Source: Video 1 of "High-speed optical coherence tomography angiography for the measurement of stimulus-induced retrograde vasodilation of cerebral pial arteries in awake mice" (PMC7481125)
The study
The authors develop a fast, label-free optical imaging method to measure how the diameter of arteries on the brain surface behaves around a brief sensory stimulus in awake mice. They also use optical intrinsic signal imaging (OISI) to map blood signals and choose where to measure.

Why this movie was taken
It shows the awake set-up and an example OISI recording. A male C57BL/6N mouse with a chronic cranial window over the right barrel cortex is head-fixed on a treadmill. Top: web camera view used to check behaviour; the green light is presumably the OISI illumination (530 nm). Bottom: simultaneous OISI of the window, in false colour, showing fractional intensity difference from baseline, which reports changes in total haemoglobin concentration. No colour bar is given, so the sign of the colours is unsure. One left whisker (E1) is vibrated at 10 Hz for 0.3 s; printed time 0 is presumably stimulus onset. Frames are 0.25 s apart, from -1.50 to 9.00 s. Scale not stated.

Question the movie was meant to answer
Does the total haemoglobin signal over the cortex change around the whisker stimulus, and if so where and when, and does the animal move during the recording?

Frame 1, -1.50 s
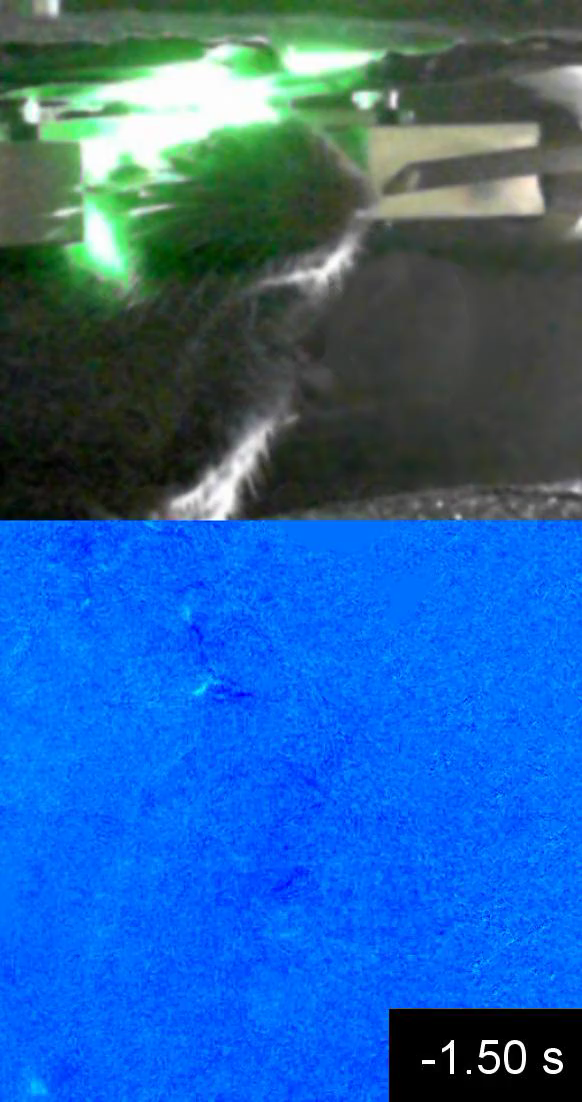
The barrel cortex of this awake, head-fixed mouse is near its resting blood volume, with 1.5 s to go before the whisker is vibrated. Each large whisker has its own cluster of cortical neurons, a barrel, and input from the left E1 whisker crosses through brainstem and thalamus to the right hemisphere under the window. From other work, active neurons, interneurons and astrocytes release signals that relax arteriolar smooth muscle. Dilation spreads upstream along the endothelium to the surface arteries, and the extra blood raises total haemoglobin, usually within about a second. Near 530 nm, oxy- and deoxyhaemoglobin absorb almost equally, so the map mainly follows blood volume rather than oxygenation. The brief stimulus will test how local and how fast this supply response is.

At present the haemoglobin signal is almost uniform across the cortex, with no focus that could mark an active barrel. The few thin, branching deviations probably follow surface vessels; adjacent stretches differ in opposite directions, which could reflect spontaneous changes in vessel tone or a slight brain shift that displaces vessel edges. The mouse sits with its head held at the implant, and a single frame cannot show whether it is still, which matters because locomotion and whisking also change cortical blood volume.

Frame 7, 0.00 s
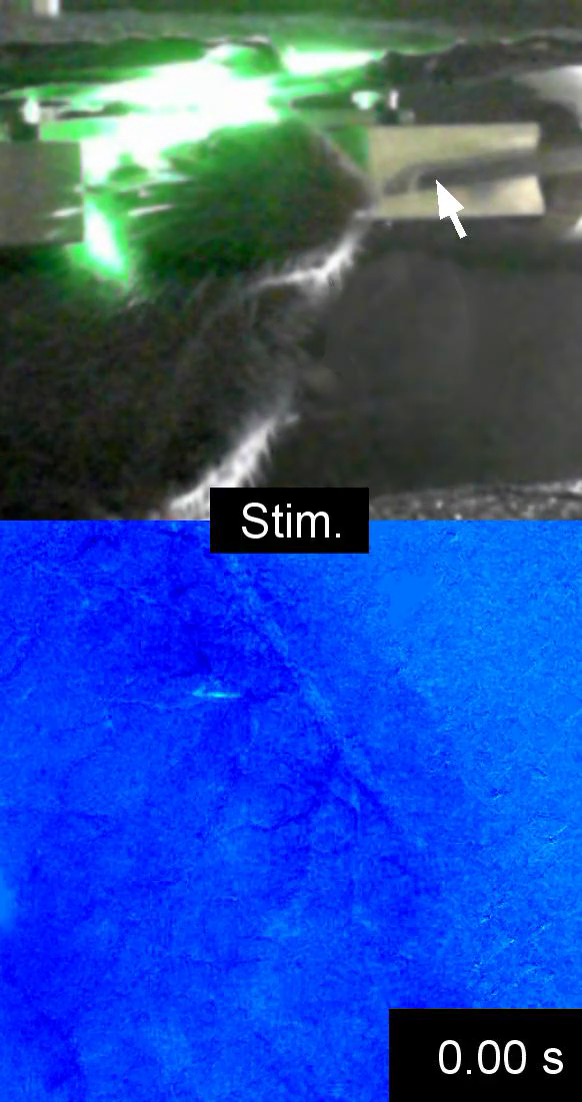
The cortex's blood volume is already shifting before the whisker moves, so this is spontaneous activity and not a sensory response. From about -1.0 s the haemoglobin signal drifts in one direction across a broad area, but most of the change is over by -0.5 s; after a small rebound it is only slightly further along at time 0. Tissue along one flank stays near its starting level and may be less perfused or lie beyond the clear window. Against this drift, a small arc-shaped patch of opposite sign appears near the middle by -1.25 s, is clearest around -1.0 to -0.75 s and has almost gone by 0 s, so one small site is doing something different from the tissue around it. In the last half second a long, straight band stands out, probably a large surface vessel or its edge.

In other awake mice, slow vasomotion, arousal and small fidgets (PMC8802326) produce such swings; without a colour scale I cannot say whether volume is rising or falling. The mouse does not walk and its head is steady, but fur along the lower body or forelimb edge shifts slightly around -1.25 to -0.75 s, as breathing or a small limb movement would do. At 0 s the stimulator blurs as it vibrates the E1 whisker; any evoked response must now be read against this unsettled baseline.

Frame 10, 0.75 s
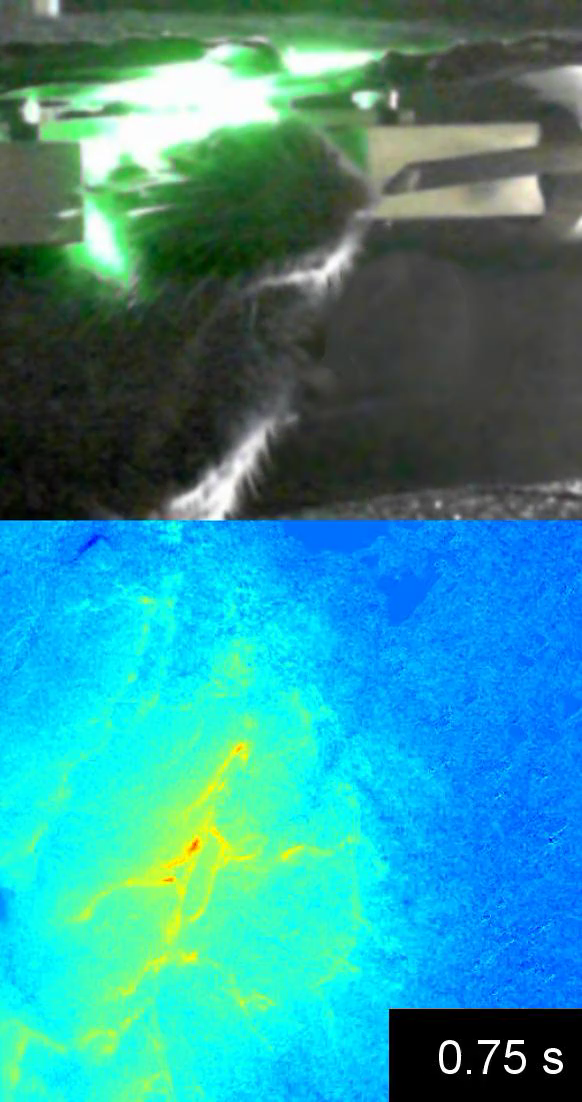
The cortex has now mounted a fast blood-volume response, and surface vessels and tissue join it together. At 0.25 s the haemoglobin signal edges up almost everywhere in the later response area, though by no more than the earlier spontaneous steps. By 0.50 s the rise is clear: a branching vessel near the middle stands out because its change is largest, but the tissue on both sides is rising in the same step. By 0.75 s the vessel tree is strongest at its central branches and the surrounding tissue has covered about the same fraction of its climb; the far flank rises only slightly.

This fits active neurons in and around the E1 barrel relaxing arteriolar smooth muscle, with dilation conducted along the endothelium into pial branches and extra blood filling the microvessels beneath. At 0.25 s per frame the movie cannot say which compartment moved first, and in other barrel-cortex work onset times overlap between capillaries, penetrating and pial arterioles (PMC8270975). The shift is probably a rise in total haemoglobin, which would make the opposite pre-stimulus drift a fall. The area is too broad and vessel-shaped to outline one barrel.

The mouse does not walk, but its face fur shifts very slightly at 0.25 s, so a small startle or arousal could contribute. The view of the mouse at 0.50 s repeats the 0.25 s image, so it cannot show whether vibration continues as the response becomes clear.

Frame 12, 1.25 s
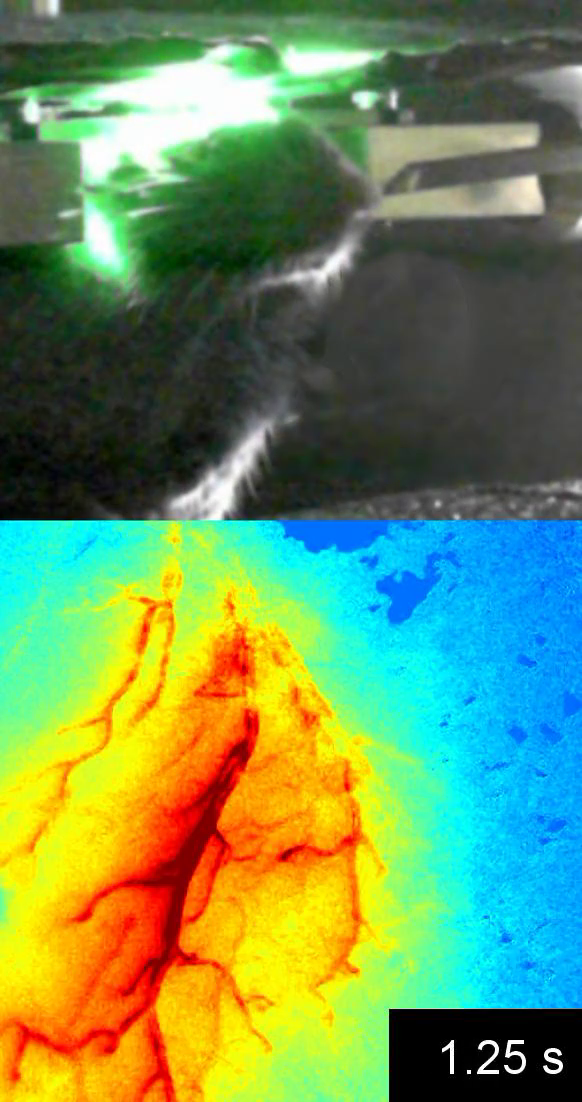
The blood-volume response keeps growing well after the 0.3 s vibration has ended, as expected if arteriolar smooth muscle relaxes and vessels fill more slowly than neurons fire. Between 0.75 and 1.25 s, the haemoglobin signal climbs steeply at each step and has not visibly levelled off. The central surface trunk changes from thin, patchy streaks to a broad, continuous band. Widening of an artery would do this, although a saturating display could also thicken it.

Side branches, an outlying pair of vessels and a vessel along the margin toward the far flank strengthen too. This fits dilation conducted through the pial network, but the same vessels were faintly present at 0.75 s, so the apparent spread may be a shared rise becoming visible. Tissue between vessels climbs as well, most strongly beside the trunk, probably as microvessels take up blood. The signal falls off toward the far flank, which gains only about a tenth as much as the tissue beside the trunk; small patches there show no change at all, probably because the camera is saturated, so the flank is a weak reference.

The visible body holds still, making locomotion an unlikely driver; fine whisking remains unresolved.

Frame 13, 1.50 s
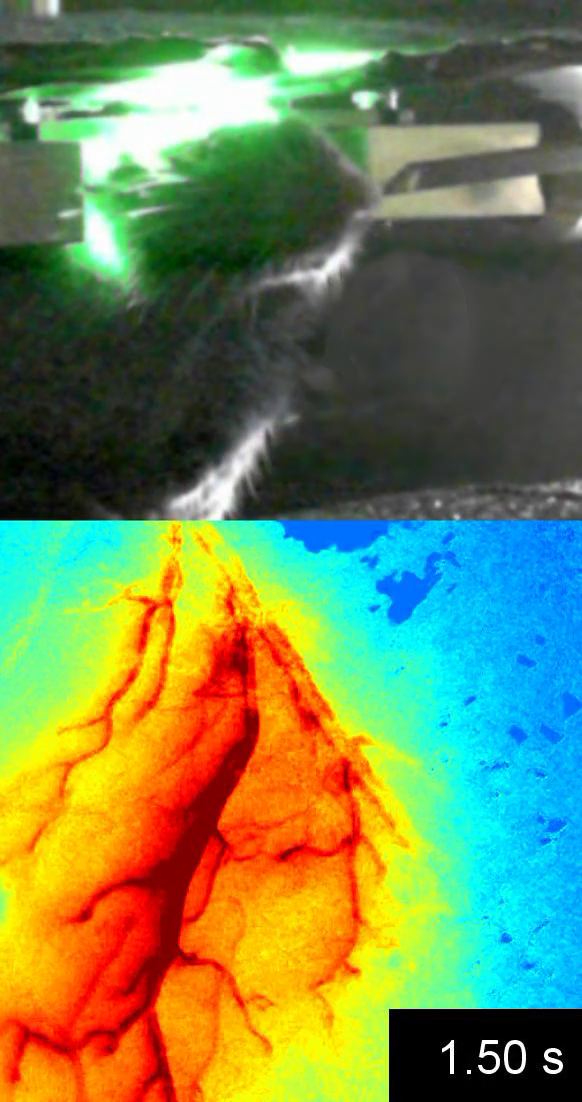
The cortex is still gaining blood at 1.5 s, over a second after the vibration ended, but the climb has slowed to about half of the previous step, so the supply response is nearing its peak. In the central surface trunk, the separate streaks seen at 1.25 s have merged into one solid band, and strong signal now reaches further along it. Streaks along a vessel's edges would fit an artery widening, with blood replacing tissue at its margins. The trunk is now at the top of the display range, however, so its solid width cannot be read as diameter, and a vein filling with blood is not excluded.

The tissue on both sides of the trunk rises too, probably as capillaries and small vessels inside the cortex take up more blood. Vessels along the flank-side margin form a more continuous line and gain more than most tissue, suggesting that the volume change involves much of the connected surface network. The far flank has gained only about an eighth as much as the tissue beside the trunk, so the response remains regional. The view of the mouse repeats the 1.25 s image, so it adds no new evidence about movement.

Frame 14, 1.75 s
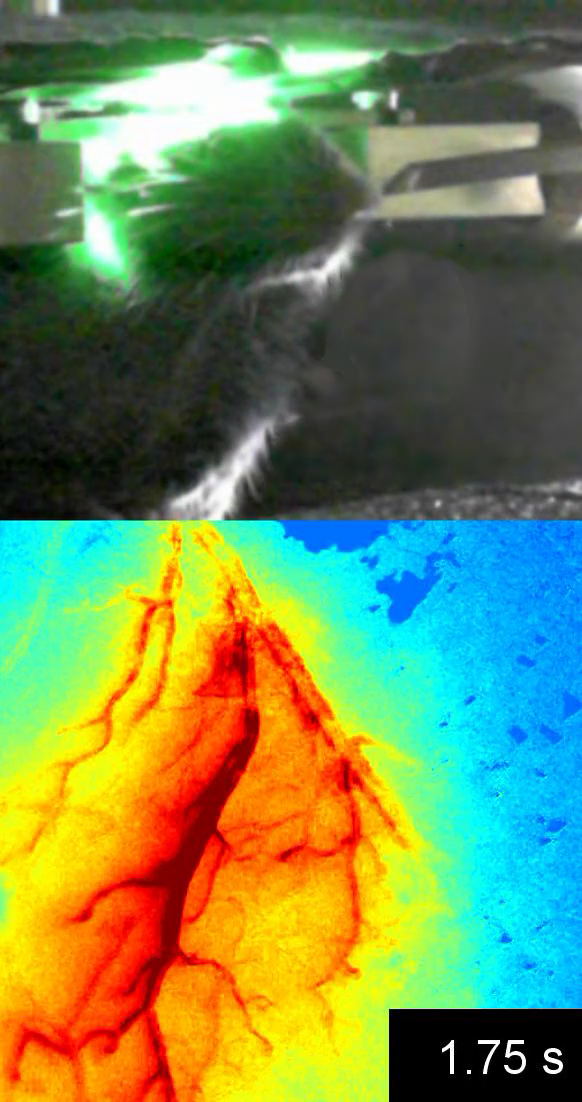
The cortex's blood-volume response has stopped climbing and is just past its peak. Tissue on the side of the central trunk away from the flank-side margin loses signal most clearly. A weaker streak reopens inside the upper trunk, and its saturated band narrows slightly. Tissue between the trunk and that margin changes a little less, and the vessels along the margin hold their signal.

With whisker input over for more than a second, dilating signals are probably fading and arteriolar smooth muscle is regaining tone, while blood drains from the microvessels. The uneven decline suggests that regions do not turn over quite together, but one 0.25 s step could also contain spontaneous vasomotion. The narrower band may only mark signal dropping below the display ceiling, so it does not prove constriction. The mouse's visible body stays still.

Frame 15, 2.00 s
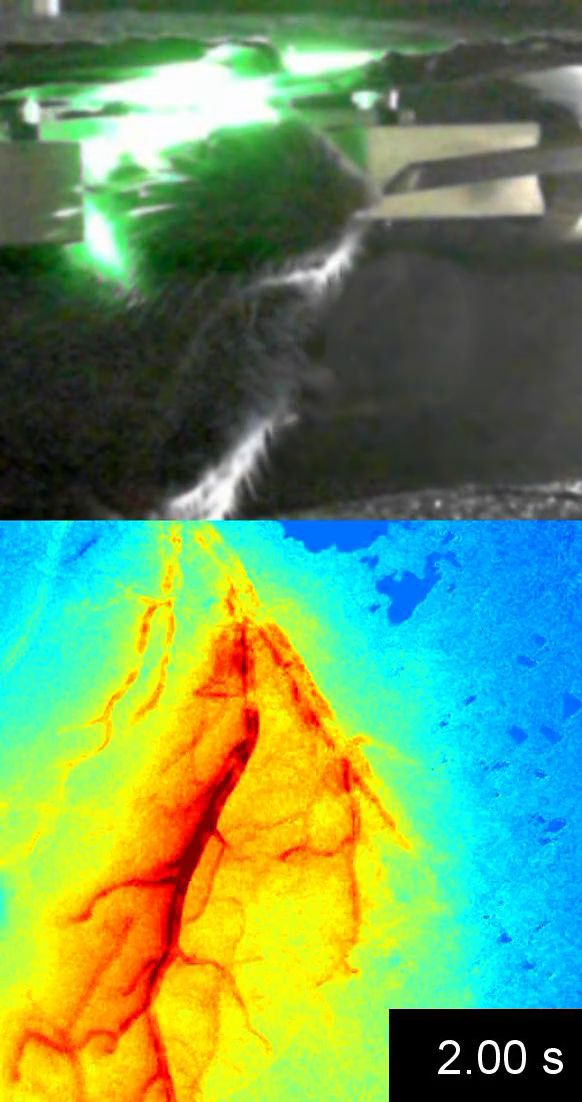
The cortex is now clearly giving back its extra blood, confirming that the response peaked around 1.5 to 1.75 s. The haemoglobin signal falls on both sides of the central trunk, and the vessels along the flank-side margin, which held at 1.75 s, now weaken too. Their lag was therefore short, about one 0.25 s step. The outlying pair of vessels and the tissue around them fade strongly, leaving the highest signal in the trunk, its nearest branches and the strip of tissue beside it.

The upper trunk separates again into streaks along its edges with a weaker core, reversing the merging seen during the rise. An artery narrowing as its smooth muscle regains tone would do this, though part of the thinning is signal leaving the display ceiling. Lower inflow would probably let the microvessels empty as well. The signal remains well above its pre-stimulus level, and the mouse's visible body stays still, so a change in posture is unlikely to explain the fall.

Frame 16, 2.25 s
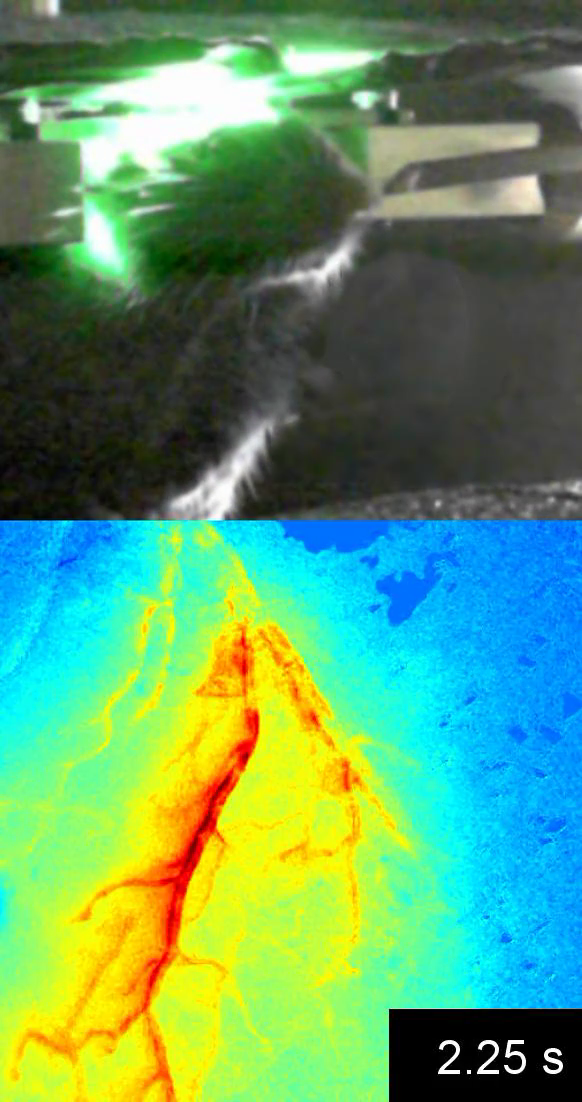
The cortex keeps losing its extra blood, and tissue and vessels now separate more clearly. Haemoglobin signal falls across nearly the whole responding area, including the tissue between the central trunk and the flank-side margin, where fine branches fade almost into their surroundings. The trunk, its nearest branches and a strip of tissue on the side away from that margin stay highest. That strip may lie nearest the active barrel or in the trunk's supply territory; the map alone cannot say which.

Much of the trunk has dropped below the display ceiling, leaving a thin line of strongest signal inside a still broad band. Arteriolar smooth muscle is probably regaining tone, reducing inflow while microvessels empty. In other work, arteries recover faster than veins, so this quick fall suggests a largely arterial and microvascular response, although a spontaneous downswing could add to it. The mouse's visible body stays still.

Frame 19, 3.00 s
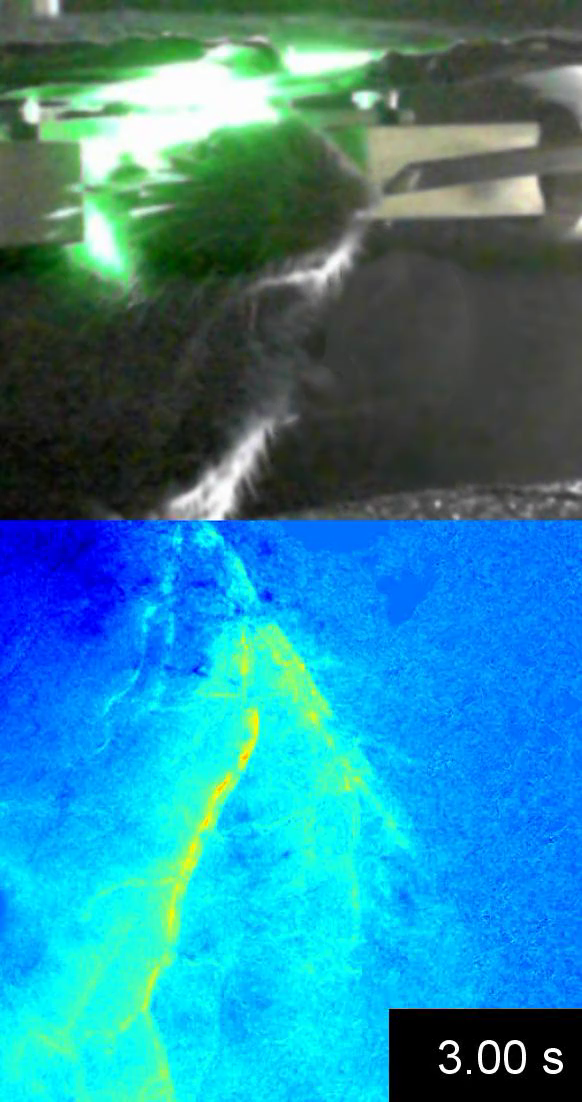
The cortex has given back most of its extra blood within about 1.5 s of the peak, and part of it is overshooting downward. Haemoglobin signal falls at every step, and by 3.00 s tissue on both sides of the central trunk is only slightly above the far flank. Beyond the outlying vessel pair, tissue drops below the flank's level from about 2.50 s and keeps deepening, while the pair itself stays slightly higher.

Arteriolar smooth muscle has probably regained tone, cutting inflow while the microvessels empty. The local dip could be a post-stimulus constriction, but a return of the spontaneous downward drift seen before time 0 would look similar.

The trunk holds its signal longest, now as a narrow, beaded line well below the display ceiling, while its side branches almost vanish. It could be an artery still slightly dilated or a slowly emptying vein. The visible body stays still.

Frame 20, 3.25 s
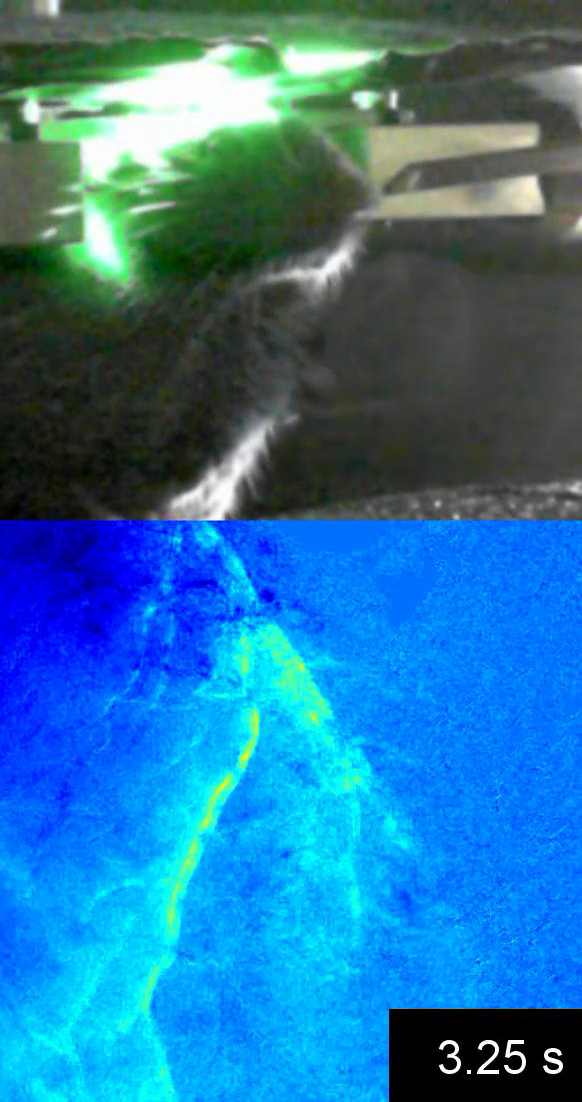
The cortex keeps losing blood volume, and the downward overshoot is spreading out from where it began. Tissue beyond the outlying vessel pair falls further below the far flank, and the low zone now extends toward the upper trunk, while the pair itself fades to faint, broken traces. Tissue between the trunk and the flank-side margin is only a little above the flank's level, so about a tenth of its evoked gain remains.

The spread over 0.75 s makes a one-frame fluctuation unlikely. Arterioles may be tightening past their resting tone, but the pre-stimulus drift was also broad and in this direction, so a slow spontaneous swing could be pulling the same tissue down.

The central trunk dims and narrows to a thin, beaded line, and vessels along the flank-side margin keep a patchy signal. This residue fits larger vessels recovering later than the microvessels, whether artery or slowly draining vein.

The mouse now fidgets: the fur of its neck and chin shifts together in one step, the clearest movement so far, while its body does not walk. The overshoot was already under way by 2.50 s, so this small movement did not start it, but such fidgets drive blood-volume changes in other awake mice (PMC8802326).

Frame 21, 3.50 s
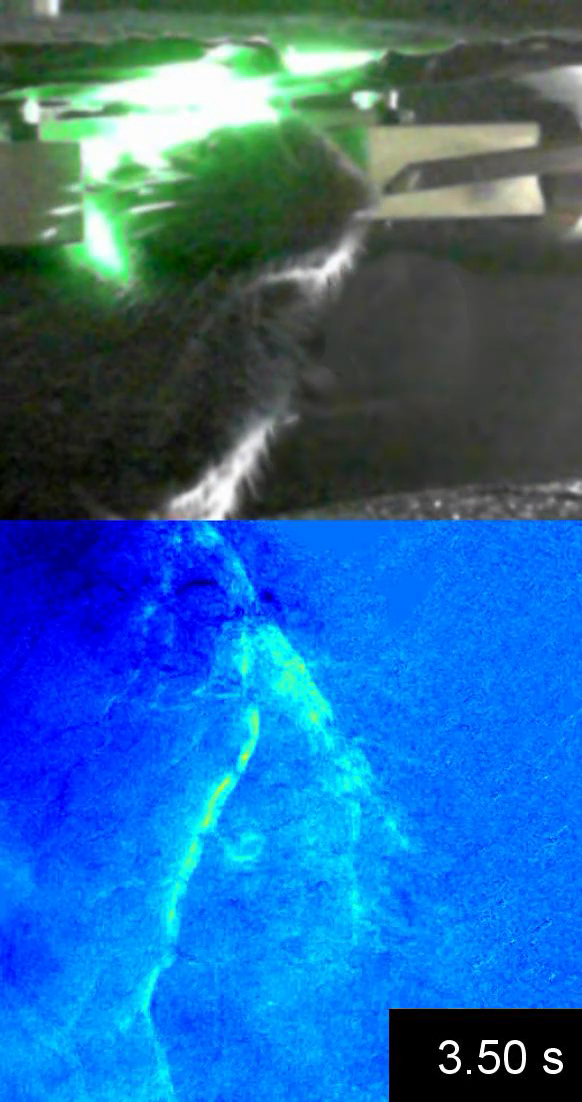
The cortex's blood volume keeps falling, and the undershoot now covers much of the tissue on the side of the trunk away from the flank-side margin. The low zone reaches farther down beside the trunk, and the strip of tissue that had held its gain longest drops to about the far flank's level. The spread described at 3.25 s need not be a travelling constriction: a shared fall would take tissue below the flank first wherever it started lower. Renewed arteriolar tone with emptying microvessels would produce this, as would a returning spontaneous downswing.

The trunk dims along its length, most clearly in its lower part, and the vessels along the flank-side margin weaken but stay above their surroundings, so the larger vessels still lag.

Against this fall, a small ring-shaped patch brightens beside the middle of the trunk, at the same place as the arc-shaped patch seen from -1.25 s. A fixed local source, such as a penetrating vessel changing tone, is therefore more likely than chance noise. The view of the mouse repeats the 3.25 s image, so it cannot show whether the fidget continues.

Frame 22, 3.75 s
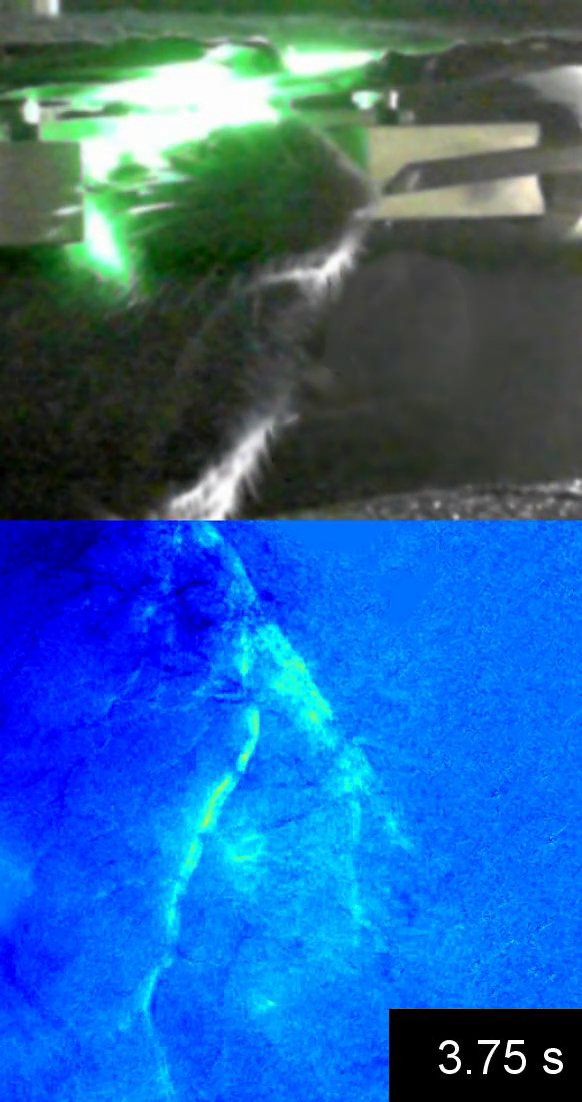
The cortex's undershoot is beginning to level off where it started, while it still deepens elsewhere. Tissue beyond the outlying vessel pair stops falling and looks slightly less depleted, but haemoglobin signal drops further in tissue beside the lower trunk, away from the flank-side margin. These steps are small, so arteriolar tone and microvascular volume are probably nearing a turning point, although a slow spontaneous swing would look the same.

The trunk dims slightly again along its lower part, whereas the vessels along the flank-side margin roughly hold their signal, so the larger vessels still lag the tissue.

The ring-shaped patch strengthens, and the tissue just around it rises too, giving it a diffuse halo; a second faint spot appears farther down. A penetrating vessel relaxing and filling the microvessels it supplies would look like this, but the cause is uncertain. The mouse's chin fur is still displaced from its earlier position, so the small fidget has not ended, although the body does not walk.

